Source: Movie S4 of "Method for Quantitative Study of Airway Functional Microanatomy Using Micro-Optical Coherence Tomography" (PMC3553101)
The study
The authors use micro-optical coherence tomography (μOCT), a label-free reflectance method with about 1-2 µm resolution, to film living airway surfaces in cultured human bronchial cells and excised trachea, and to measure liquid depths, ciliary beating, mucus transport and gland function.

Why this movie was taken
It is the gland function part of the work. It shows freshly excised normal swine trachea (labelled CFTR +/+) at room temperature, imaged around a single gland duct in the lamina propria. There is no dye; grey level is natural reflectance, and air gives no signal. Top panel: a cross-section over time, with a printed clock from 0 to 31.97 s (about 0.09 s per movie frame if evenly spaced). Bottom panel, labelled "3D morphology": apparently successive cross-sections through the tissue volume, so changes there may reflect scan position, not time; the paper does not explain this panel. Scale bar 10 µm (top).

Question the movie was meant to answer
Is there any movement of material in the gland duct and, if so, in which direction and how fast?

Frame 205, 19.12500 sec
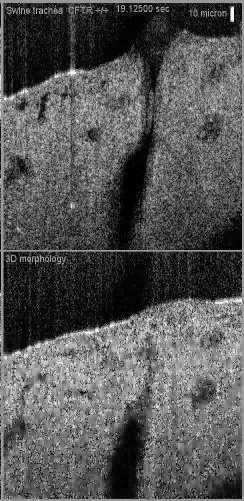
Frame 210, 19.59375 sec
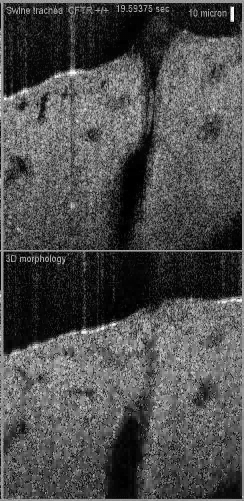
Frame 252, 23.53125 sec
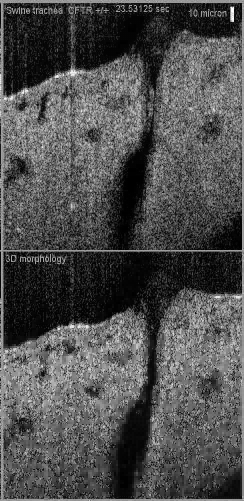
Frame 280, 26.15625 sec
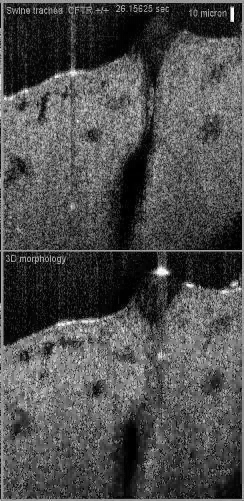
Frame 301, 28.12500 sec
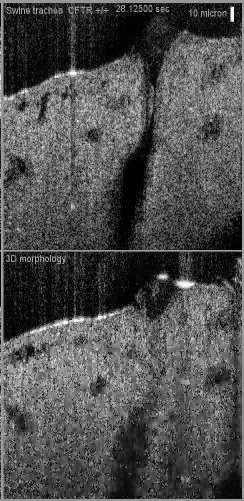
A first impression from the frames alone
A clear lane seems to run beside the mucus strand in the neck, so the plug may not seal the duct. Seen: the neck is almost uniformly dark from lumen to mouth around frames 252-254, yet contains pale strands by frame 264, where the section resembles the time series. Inference: mucus sits off-centre, with watery secretion beside it. Fluid could then bypass the plug and pull it by shear, at a speed the plug does not report. This weakens the simple 'pushed from below' explanation in the summary, which assumes the plug blocks the neck.

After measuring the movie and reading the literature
Mucus slug does not fill the gland duct
In one pig airway gland duct, the moving pale mucus fills only about a fifth to two fifths of the upper neck and has dark space around it, but whether liquid flows through that space was not measured.

The claim that liquid flows past the mucus and drags it needs a flow measurement in the dark lane. That cannot be made from this movie, so the mechanism is untested. What can be tested is the shape, in one duct and one volume.

A pig gland duct narrows to a neck below the airway surface, and pale mucus moves up it. Volume slices 250-256 cut a dark band from deep lumen to mouth; pale strands occupy the neck by slices 258-264. The time-series section registers to slices 260-263, so the two views differ by position. In the upper neck a pale core lies beside a dark space that is wide on one side (about 8 slices) and thin elsewhere. In 5 of 7 rows the border is deeper than in any of 60 tissue controls; counting dark directions alone does not discriminate. The dark side is continuous through 40 of 40 row steps. The core fills 20-38% of the outlined lumen in 14 of 14 tests, with large outline error. In the time series, dark margins flank the moving slug in 9 of 9 time blocks, with dips of 40-67 grey against at most 20 in tissue.

Several results limit the reading. No enclosed core was found at a fixed threshold in 12 rows. Near the mouth the pale material meets the wall on one side. The mucus is a finite slug that rises about 20 px in 30 s, and below it the neck is dark in every slice, so the dark lower neck is only an empty neck. That partly meets the first reader's own refutation test.

On flow, the lanes gave zero shift, and an autocorrelation test failed its control in air. The dark material could be clear gel that seals the duct. A leaky slug could also still be pushed from below; pushing has been proposed for largely unciliated pig ducts.

The paper already prints the geometry: Fig. 6B shows a pale core in a dark patch, without comment. It defines flow by the extrusion cross-section in Methods and by the duct cross-section in Results, a possible three to five fold difference here. Movie S3 has a loosely similar human opening. Fluid flowing along gland mucins is an existing model.

I rate the gap as real in this duct (0.93) and faster liquid bypass as possible (0.2). Tracer beads or Doppler in the wide side would decide.

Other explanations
1. Volume recorded with an empty neck: true for the lower neck, false at rows 82-106 where core and gap coexist. As the whole explanation, 0.07.
2. Dark material is clear mucin gel moving with, or stuck around, the core, so the duct is effectively sealed: not excluded, since the lanes hold little to track. Best shift was zero in both lanes, which does not favour bypass, although wall blur mixes in. About 0.4.
3. Ciliary layer or blur: plausible for the ~2 px thin margins (beam 2 um). Does not explain the ~8-slice wide side; pig gland ducts are reported to lack cilia beyond a very short distance. About 0.1 for the wide side.
4. Pushed from below: compatible with a leaky slug; a gap alone does not refute it. Material above showed best shifts of 0-2 px before matching failed (r 0.4-0.5), mouth -1 to 2 px; too weak to decide.
5. Scan, speckle or compression artefact: below 0.03 for the gap as a whole, given controls and no duplicated frames.

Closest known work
Nearest: PMC3553101 (opened), same duct; Fig. 6B already prints the core in a dark lumen without comment. Left as new: only the measured fraction and continuity of the gap, and the question of which area was used.
PMC5596833 (opened): piglet glands release MUC5B bundles; proposes serous fluid flows along mucous cells and draws mucin into bundles; on the surface beads move at about 1 mm/min and bundles at 0.3 mm/min. Same idea of strand and liquid moving differently; not imaged inside a duct.
PMC8794846 (opened): pig ducts lack cilia beyond a very short distance; speculates that pressure and myoepithelial contraction may push mucus up. No lane measured.
PMC9060506 (opened): strands emerge from ducts and are pulled by cilia; nothing on flow past them in the neck in the passages read.
PMC4346163: tried, not in the collection. PMC3419645, PMC9529266: search openings only.

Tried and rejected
Lane velocity by kymograph and block matching: detects the slug, but lanes lock to zero shift, probably wall blur. Temporal autocorrelation as a flow measure: air gives 0.95 and deep lumen 0.94 at lag 1, so it fails its control. Displacement above the slug: correlations too low at long lags. Enclosed core by hole-filling at threshold 42: 0 of 12 rows; replaced by hull fraction and by ray dips with 60 tissue controls. Count of dark directions alone: not discriminating, 15 of 60 controls reach 24/24. Absolute gap width: slice spacing and the Fig. 6 bar length are not stated, and speckle correlation did not fix the spacing.

